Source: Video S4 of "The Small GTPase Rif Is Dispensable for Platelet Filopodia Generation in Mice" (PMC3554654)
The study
The authors made a constitutive RhoF knockout mouse and compared its platelets with wild-type ones, asking whether Rif has a role in platelet shape change, including making filopodia, and in other platelet functions.

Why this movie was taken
It shows live washed platelets from RhoF−/− mice added to a well coated with fibrinogen (100 µg/ml) in Tyrode's-HEPES buffer at 37°C, without flow, at 3×10^7 cells/ml. The caption mentions no added agonist. Video S3 is the wild-type counterpart. Single panel, label-free differential interference contrast (DIC), greyscale; no fluorescent marker. Images were collected at 1 frame/s for 20 min, but the file has 600 frames. No clock or scale bar is visible in the first and last frames. The paper does not identify the individual objects in view.

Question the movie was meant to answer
How do platelets lacking Rif behave on a fibrinogen surface over time, what shapes do they take, and does this differ from wild-type platelets?

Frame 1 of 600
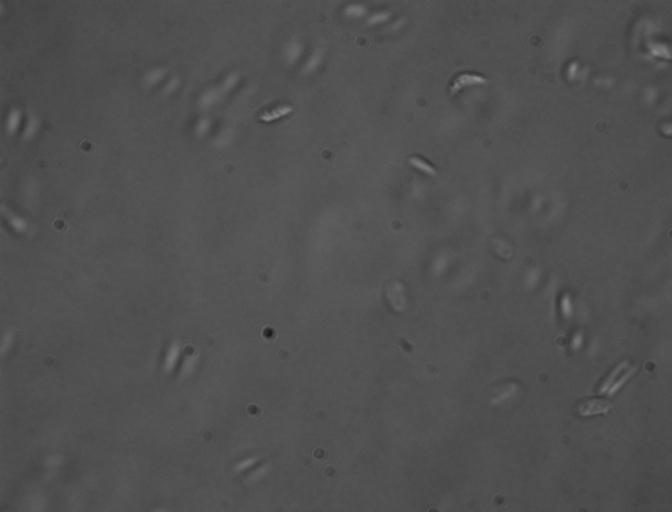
Mouse platelets without RhoF are settling through still buffer toward fibrinogen-coated glass, and most have not yet begun to spread. Many are blurred, so they still lie outside the focal plane. Their paired outlines may be one defocused cell rather than two. Sharper cells look like slim rods or smooth ovals, as expected of discs seen edge-on or more face-on, and none shows a clear filopodium or lamellipodium. One granular, crescent-shaped cell could be a tilted disc or a platelet already deforming; a single frame cannot tell.

A platelet is an anucleate fragment whose resting disc is held by a ring of microtubules and a spectrin-actin cortex. From other work, integrin αIIbβ3 can bind immobilised fibrinogen without added agonist, then signal inward through Src kinases, Syk and PLCγ2. Calcium rises, and secreted ADP and thromboxane reinforce activation. Actin then assembles into filopodia, with Rac and Arp2/3 driving the sheets that fill between them.

In other cells, Rif drives filopodia through formins of the mDia family. The movie therefore asks whether platelets lacking Rif can still attach, extend filopodia and flatten, or whether Cdc42, other GTPases or other actin assembly routes suffice. Judging any difference needs the wild-type movie.

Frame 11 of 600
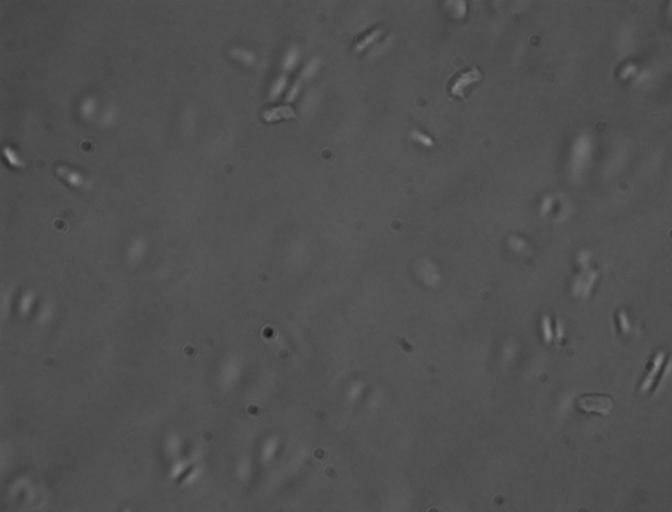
Three RhoF-null platelets are now held by the fibrinogen and changing shape, while their neighbours still tumble and drift. The crescent-shaped cell stays in place and widens step by step into a broader, angular body with pointed corners. This favours an attached platelet deforming, although a held disc tilting toward the glass could contribute. The slim, granular rod becomes a broader, notched block, and the anchored cell near the lower right becomes a smoother, flatter-looking slab with a small corner projection.

Probably, αIIbβ3 bonds resist Brownian motion and start the outside-in signalling that remodels cortical actin. Losing Rif therefore does not prevent stable attachment or early shape change here, but the corners are too small to call filopodia.

Unattached platelets keep switching between rod and oval views, as rigid discs turning in buffer would. One paired outline merges into a single rod and splits again, supporting one cell seen doubled by the optics.

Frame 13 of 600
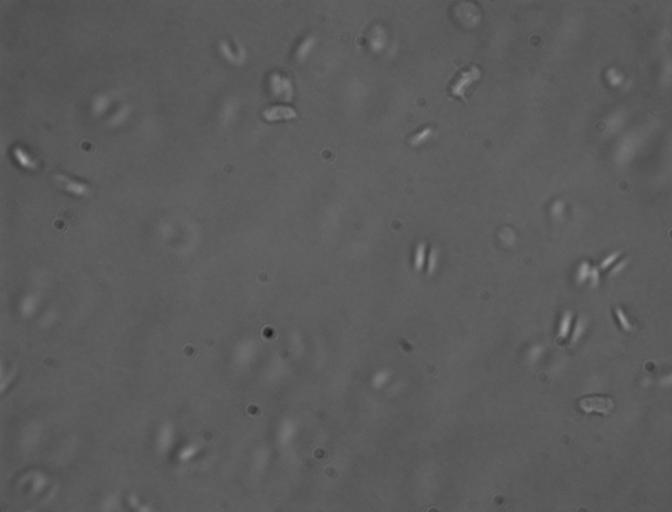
The three anchored RhoF-null platelets hold their positions while small parts of their edges keep remodelling. No further cell clearly joins them. The former crescent keeps about the same broad, bar-like body, and its lower corner puts out a short, fine process, clearest at frame 12 and still present at 13. The slab-shaped cell keeps its footprint, with small corner projections along one side. Local actin assembly and cortical contraction probably reshape these margins, but slight tilting could contribute; the new process is thin enough for an early filopodium yet too short to name as one, and there is no broad lamellipodium.

Around them, unattached platelets keep their compact form as thermal motion and residual currents turn them. One oval becomes a slim paired profile, as a disc rolling edge-on would, and a long rod near the slab drifts out of view. A few rods pivot with little displacement, so they may be weakly tethered, though chance could explain this over so few frames. Capture by fibrinogen and firm integrin bonding probably still limit how many cells begin to spread.

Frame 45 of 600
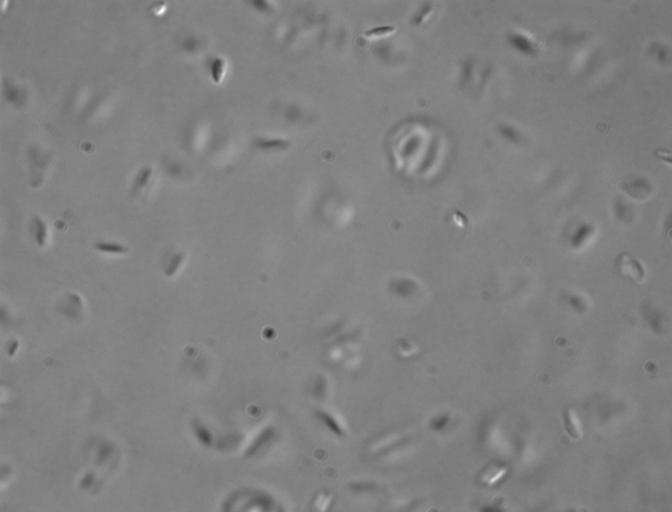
The anchored RhoF-null platelets keep reshaping in place, and two more settle and stay: one near the top and one near the centre. The former crescent becomes a bar with a slight waist and pointed lower corners. The slab-shaped cell keeps a small downward corner from about frame 18, and the third anchored cell tapers into a teardrop with a fine tip at one end by frames 26–34. The central newcomer changes fastest: a smooth oval slab at frame 30, it carries several thin spikes fanning from one end by frame 35. These are the first good filopodium candidates, formed without Rif within a few frames of firm contact. Probably, αIIbβ3 signalling drives actin assembly at the cell ends as the resting disc gives way.

The cells look faint at some moments, such as frames 34–35 and 40, but are crisp again at 38, so the fading follows focus and does not show thinning.

By frame 45 focus and brightness change abruptly, turning many outlines dark or blurred. The anchored cells can still be placed at frame 44, so the field is the same and they have not detached. Most other platelets are compact rods and ovals, probably unspread.

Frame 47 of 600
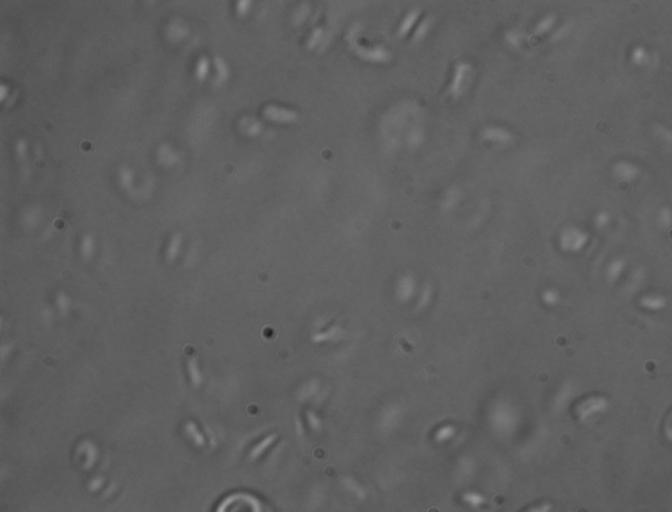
The RhoF-null platelets show no clear new spreading here; most remain compact, as expected of cells not yet firmly bound to fibrinogen. Their outlines shift together from dark to bright, and many double briefly before becoming single again, so a focus or illumination change explains this better than a simultaneous cellular response. It also strengthens the earlier reading of paired outlines as one defocused cell.

The long-anchored cells come through this change in the same places: the former crescent as a thick rod near the top, the slab toward the lower right, and the central newcomer as a short streak whose fine spikes are lost to blur. Their bonds to fibrinogen therefore hold.

Two rods in the lower left keep nearly the same place and tilt, suggesting that they are tethered or resting on the surface. Toward the right edge, another platelet stays put while its short rod profile becomes rounder and lumpier. It could be swinging face-on around a few αIIbβ3 bonds, or its cortex could be starting to deform; the focus change prevents a choice. A notched cell and a curved cell near the top also hold position, but no filopodium or lamellipodium can be made out on either.

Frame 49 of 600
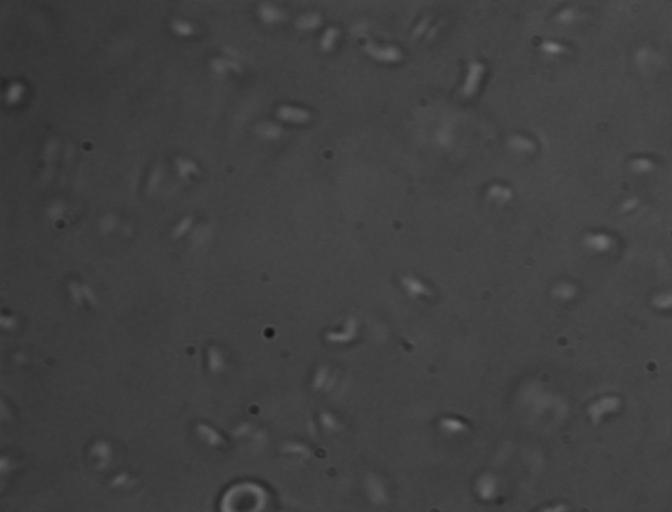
The firmly held RhoF-null platelets stay held, while the rest still tumble without spreading. The curved and notched cells near the top, the thick rod that was the crescent, the bent slab toward the lower right and the cell just below centre all shift sideways together in one step, then hold still. They keep their spacing, so the specimen moved beneath the optics; this is not migration.

Two of these cells seem to change outline, but defocus probably explains most of it. The one below centre goes from a streak to an L with a raised arm, and that arm lies at the end where fine spikes were seen around frame 35. The lower-right cell shows a clearer bend with a short downward corner, which it already had from about frame 18. These are probably blurred views of deformations made earlier by actin assembly at integrin-anchored edges, and neither extension can be called a filopodium in this focus.

The platelet toward the right edge moves farther than this group and narrows from a lumpy, face-on outline. This favours a disc turning in buffer over the cortical deformation I considered earlier.

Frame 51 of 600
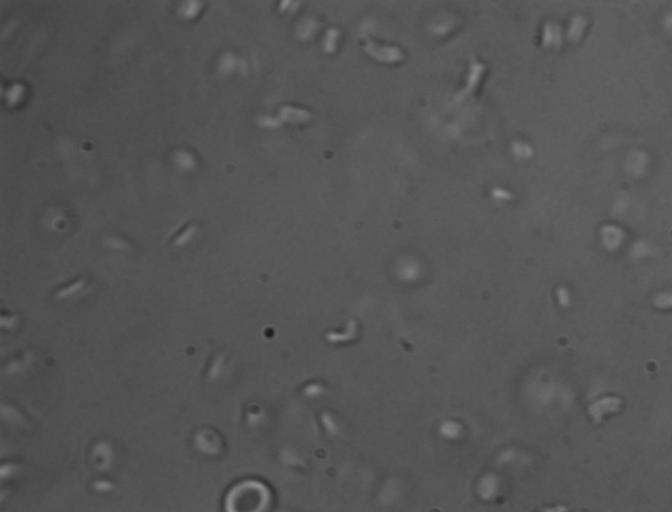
The firmly held RhoF-null platelets keep their bent shapes while their unattached neighbours go on turning. After a brief loss of focus, the L-shaped cell just below centre returns in the same place with its arm still raised, and the curved cell near the top also persists. The L is therefore a lasting deformation of the fibrinogen-anchored newcomer that spiked earlier, not a tilting disc. The lower-right cell again shows its bend and short downward corner; its edge looks more scalloped, but sharper focus may explain that.

The thick rod near the top now has a flared upper end and a thin tail at its lower end. This could be an actin-driven protrusion formed without Rif, continuing from the short corner process it made earlier, but a blurred body lies beside the tail and could overlap it, so I would not call it a filopodium yet.

Elsewhere, an oval toward the right edge and a rod toward the lower left become rounded profiles with dark centres, as discs turning face-on would, so this is probably rotation rather than spreading.

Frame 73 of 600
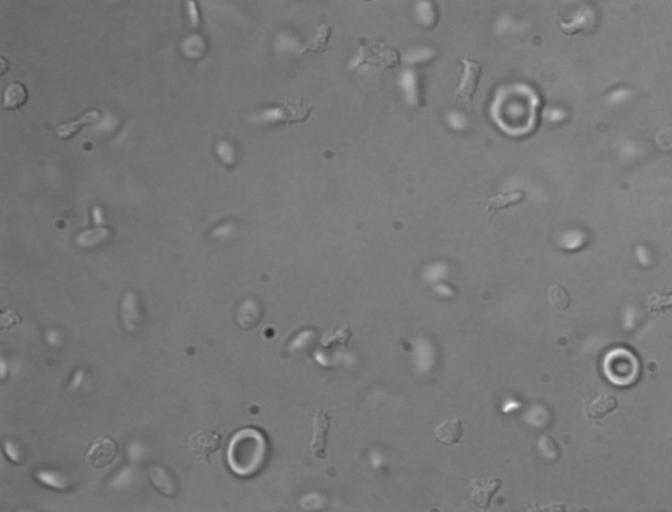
More RhoF-null platelets are now fixed to the fibrinogen and flattening, and several send out thin projections. The L-shaped cell carries fine spikes at both ends around frames 52–57, then becomes a shorter, waisted and finally angular body. The thick rod near the top becomes a waisted slab with pointed corners. Right of centre, a rod that was compact at frame 54 is held from about 58, has one thin process by 64 and several fine spikes fanning from that end by 70–73. This is the clearest filopodium candidate so far, and it forms without Rif, though sharper focus at the glass helps reveal it. Which route replaces Rif is a guess: other formins or Cdc42 could serve, but Cdc42-null platelets formed filopodia on fibrinogen in one study (reviewed in PMC4357237) and failed to in another (PMC3138762).

Shapes vary: lower cells become granular, scalloped or star-like, while one rod toward the right turns face-on and fades to a thin, smooth oval. The lower-right cell loses its downward corner by about frame 60 as it becomes a blunt block, so its protrusion was retracted or filled in by sheet-like spreading.

The larger rings are probably contaminating red cells; one tumbles and settles beside that block. The blurred body beside the thick rod was another, sharpening into a ring by frames 54–60.

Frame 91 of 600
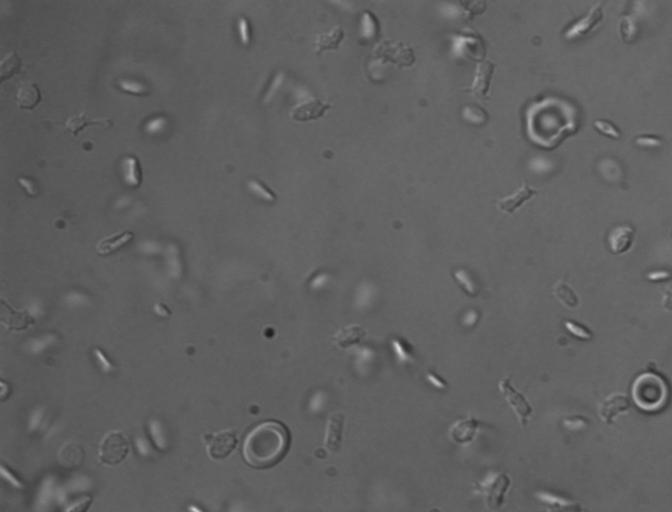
RhoF-null platelets now make clearer thin projections, and the projections change quickly. The rod-like cell at upper left draws its mass into a small granular body by frames 79–91, with a fine process on one side and a longer, knob-ended stalk on the other. The fine process is a good filopodium candidate; the stalk tapers from the cell's former rod shape, so it may be cell body stretched between two holding points. Actin bundles made through other formins or Cdc42 could support the fine one. The lower-right block also regrows its downward point from about frame 77, so that site can protrude again after losing its projection.

The spiky platelet right of centre keeps fine spikes at its first end until about frame 86, then loses them by 88 and becomes a slab with pointed corners, including one at the opposite end. Its spikes therefore lasted some twenty frames before they were retracted or filled in between by Arp2/3-driven sheets.

Capture continues: a rod toward the lower right stays put from about frame 76 and is ragged and pointed at both ends by frame 82, so firm contact can lead to deformation within a few frames. No cell yet has a broad, round lamellipodium. The angular, rolling ring is probably a crenated red cell rather than a spreading platelet.

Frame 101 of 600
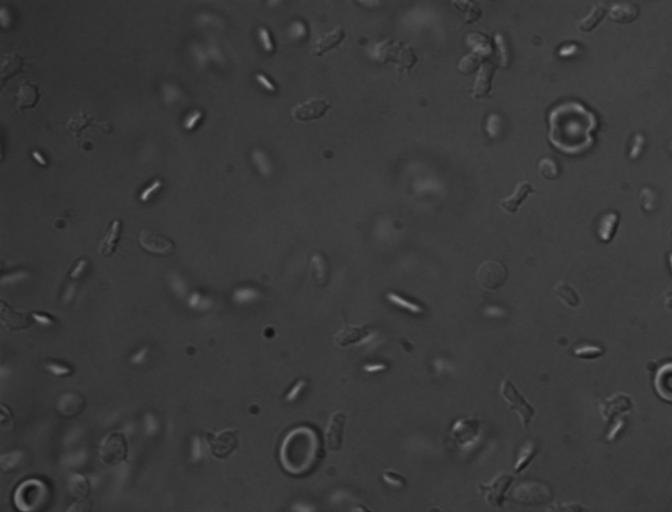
RhoF-null platelets keep turning over thin projections, with one cell extending a spike while others withdraw theirs. The granular platelet just below centre stays anchored and sends up a fine process, visible from about frame 94 and still present at 101, while its ends become pointed. This strengthens the case that filopodium-like protrusions form without Rif, probably through another formin route or Cdc42. In contrast, the platelet right of centre loses its last end spikes by about frame 96 and becomes a waisted dumbbell, and the pointed cell in the upper middle smooths into an oval. Retraction or Arp2/3-driven filling could explain both, although dimming hides fine detail by frame 101.

The upper-left cell's body becomes star-like, with several short spikes by frames 99–101, while its knob-ended stalk bends. Spikes and stalk thus coexist on one cell, as if protrusion at one end and a stretched tether at the other were independent. The lower granular cell left of the red cell carries two short, horn-like points.

Several bodies crowd the thick rod near the top; this could be early platelet adhesion or chance overlap. Smooth face-on discs are probably unspread.

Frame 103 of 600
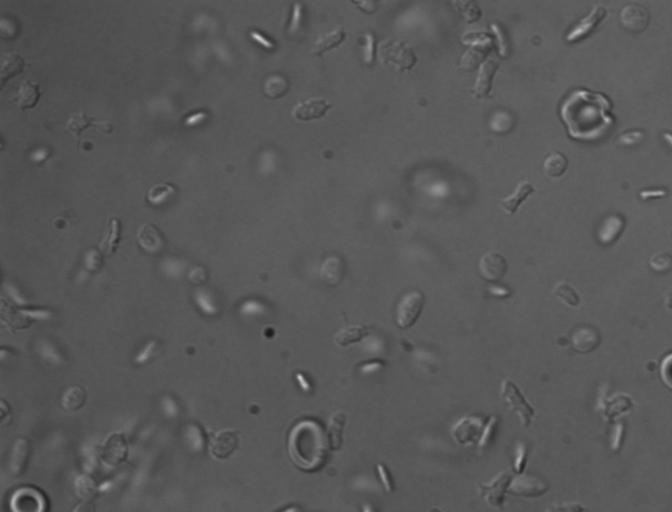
Most firmly attached RhoF-null platelets hold their shapes over these few frames, while the unattached ones keep turning without spreading. The granular platelet just below centre still carries its fine upward process, and the upper-left cell keeps its knob-ended stalk and a few short spikes. All outlast the brightness change, so they are real structures; the fine process is probably supported by bundled actin made without Rif, while the stalk could be stretched cell body.

Toward the lower left, one anchored granular platelet starts with two horn-like points and becomes rounder, leaving only short points at its edge. Local retraction or Arp2/3-driven filling between the points could do this, as could slight tilting.

Near the top, a blurred platelet moves off its granular neighbour and turns edge-on, revealing a broad, scalloped body that probably spread earlier. Beside the thick rod, one crowding platelet also flips edge-on but stays in the group. This suggests a loose contact rather than firm aggregation. The bright rod near centre becomes a smooth oval, as expected of an unspread disc rotating.

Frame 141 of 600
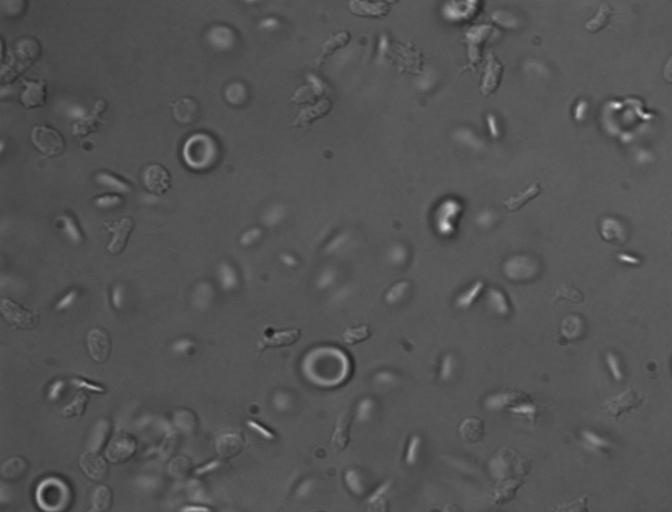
Newly captured RhoF-null platelets can now be followed from landing to deformation, while older ones keep exchanging projections for flatter bodies. Left of the granular central platelet, a compact cell drifts in by frame 107, is still turning at 109–111, is held from 113, shows short points by 119, is jagged by 122 and then lengthens into a thin slab. Fast reshaping after firm contact fits αIIbβ3 bonds forming first, then signalling to actin, and shows again that Rif is not essential for this step.

The granular platelet gains a second fine process beside the first around frames 109–120; one persists to about 134, and the cell ends as a blunt, cornered block. The upper-left cell keeps its knob-ended stalk, which shortens and thickens toward a dumbbell, with small spikes again by 141. The lower granular cell left of the red cell becomes angular and extends a long, thin process at frames 120–124, then is rounded by 141. In contrast, a slim rod farther left broadens into a forked body with fine points, and a faint cell toward the right becomes thin and star-like. Spreading remains uneven, with no broad, round lamellipodium.

In the upper middle, a second platelet settles beside the oval one and stays from frame 122, possibly platelet–platelet adhesion or just adjacent capture; both bear fine points by 141.

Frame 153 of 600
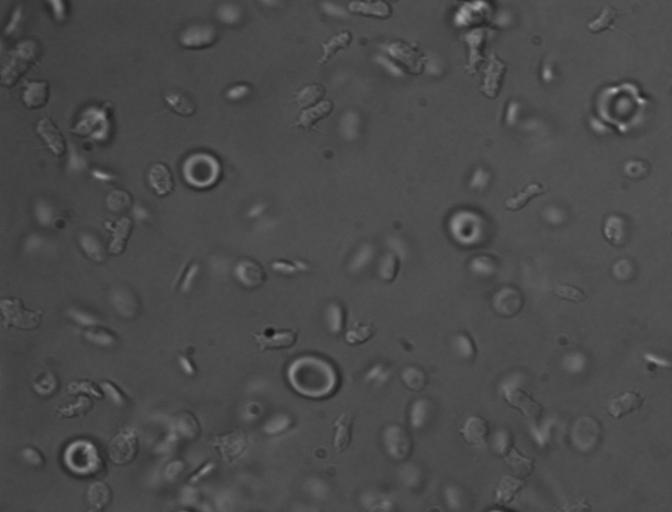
Long-attached RhoF-null platelets can go back from a rounded shape to a spiky one. Low in the field, left of the spindle-shaped platelet, the granular cell that had been angular with a long process at frames 120–124 is rounded at 141, roughens from 143–145 and carries fine points around much of its edge by 149–153. A rounded profile therefore need not mean a free disc or a finished cell; this one had withdrawn its projections and makes new ones within about ten frames. Probably, continuing integrin signalling restarts actin bundling at several sites, without needing Rif. A granular cell right of the spindle, also attached since much earlier, stays rounded with only a short point or two, so neighbours do not act in step.

The platelet near the upper-right edge shows a long, hair-like process from about frame 145, another good filopodium candidate, though it comes and goes with focus while the body hardly changes. In contrast, the central granular platelet draws up from a cornered block into a rounded, curled body, probably by cortical contraction; a neighbouring rod drifts beside it late on.

The upper-middle pair stays together and bears fine points, so its contact is lasting, but this still does not prove aggregation. Broad, round lamellipodia remain absent.

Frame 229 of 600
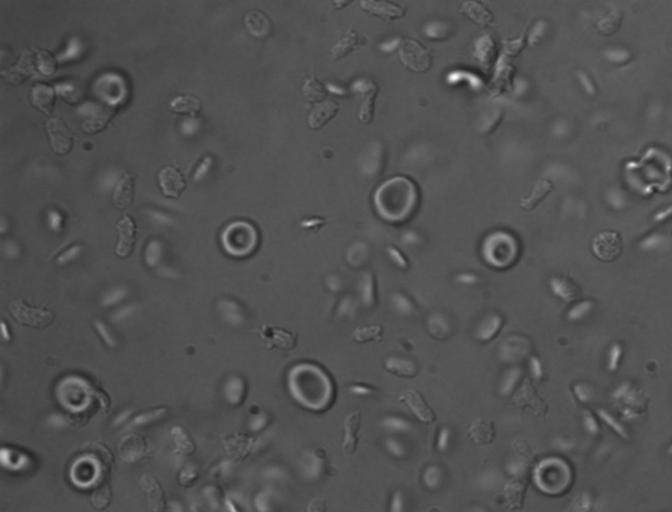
Many long-attached RhoF-null platelets now trade jagged, pointed outlines for smoother, flatter bodies. The cell at the left edge shows the sequence best: blunt and lobed around frames 162–170, it draws out a curved tail by 178–182, becomes a serrated crescent by 191–204, then rounds into a thin, granular oval by 229. The upper-middle pair and the slab to its left also lose most of their fine points, and an angular cell near the top becomes a broad oval. Probably, Arp2/3-driven sheets fill between projections while others retract; DIC alone cannot separate these. Losing Rif blocks neither the projections nor their loss, but each cell has changed more than once, so a smooth outline need not be an end state.

Progress is not synchronous. The oval in the upper left shows fine spikes at 166 and again around 191–216 before partly smoothing, while the central granular platelet passes from pointed to rounded to pointed, then a short block.

A third platelet is captured near the upper-middle pair from about 191 and is spiky at one end by 216–222. It stays a clear gap away, so this is adjacent capture on fibrinogen rather than evidence that it adheres to the pair.

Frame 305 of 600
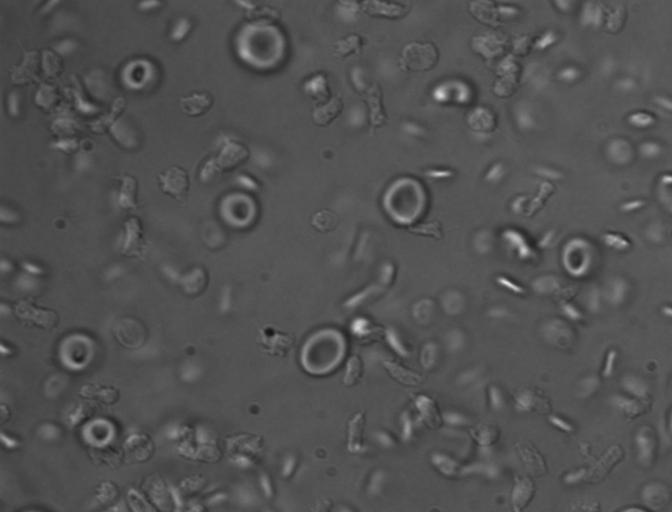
Many attached RhoF-null platelets keep reshaping in both directions, so their spreading is not a one-way passage from spikes to sheets. The left-edge cell, smooth at 229, is ragged again by 236–242, and the granular slab below the upper-left cluster regains fine points by 254. The oval near the top goes blocky and pointed around 242–254, then becomes broader and rounder with a scalloped rim. Probably, formin- or Cdc42-driven bundles, Arp2/3-driven sheets and contraction compete at each margin without needing Rif.

Near the centre, a slim cell with hair-like ends swings face-on in place between frames 229 and 236, its processes no longer visible, and persists as a faint oval that rounds into a smaller disc by about 251. It was an edge-on platelet tethered by fine processes at one end, and lying flat has not made it spread further. Capture also continues: beside the central red cell, a granular platelet held by 286 is branched by 292 and flared and pointed by 305.

The crowded upper-left group gains cells, but platelets touching the waisted slab come and go, so contact alone is not aggregation.

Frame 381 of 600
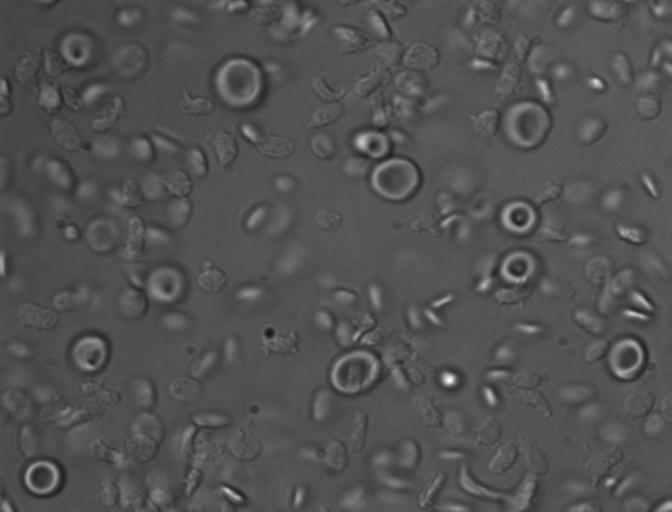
RhoF-null platelets keep landing and deforming, and the best-followed newcomer shows how quickly firm contact leads to shape change. Right of centre, a slim rod arrives beside a red cell by frame 343, tapers to a spindle by 356, flattens into an angular body by 368 and is a thin, pointed strip by 381. αIIbβ3 signalling to actin probably drives this without needing Rif. Higher up, a rounded granular disc stays put, becomes angular by 343 and then serrated, again passing directly from disc to ragged margin.

Older cells still reshape in both directions. The branched platelet beside the central red cell alternates between forked and blocky before thinning and becoming ragged, while the waisted dumbbell shortens into a compact, pointed body. In the upper left, a long-attached oval carries a fine upward spike by 381, so filopodium-like projections can form late as well as early.

Platelets also crowd around the scalloped oval near the top, perhaps adhering to one another or simply being captured side by side. Broad, round lamellipodia remain absent.

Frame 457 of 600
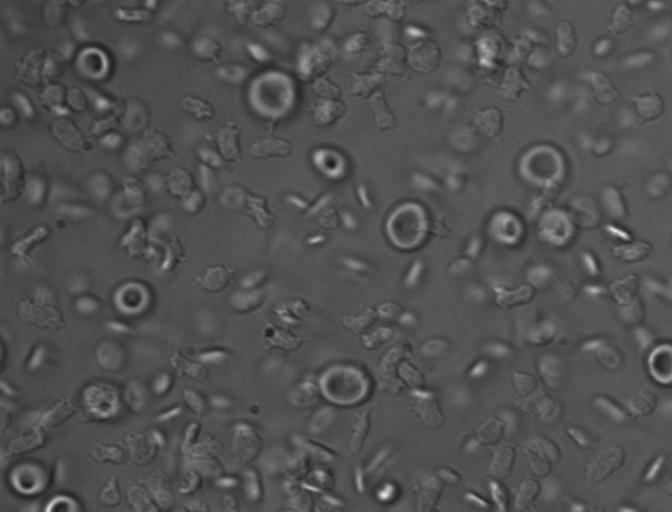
RhoF-null platelets keep their protrusive machinery active late in the recording, with some cells making new projections as others withdraw theirs. The smooth oval below the large upper red cell starts two fine upward processes by frame 384, which become a single stalk with a forked tip by about 413–419, still standing at 457. A flattened body can therefore return to making a filopodium-like process and hold it for more than seventy frames; other formins or Cdc42 probably bundle its actin. Meanwhile, the upper-left cell loses its upward spike by about frames 391–394 and becomes lumpy, so that projection was short-lived.

The newcomer right of centre thickens from a pointed strip into a ragged body by 388–406, then red cells roll over it and it cannot be followed reliably. Just below it, a different, longer-attached slab turns from blunt to pointed at its ends and is a waisted body with sharp corners by 457. Left of centre, a rounded platelet already held at the start of the interval keeps toothed margins and is angular by 457. Toward the upper right, a rounded disc becomes cornered.

More platelets gather near the debris-marked ragged cell and above the lower central red cell, but adjacent capture could explain this as well as aggregation. Broad, round lamellipodia remain absent.

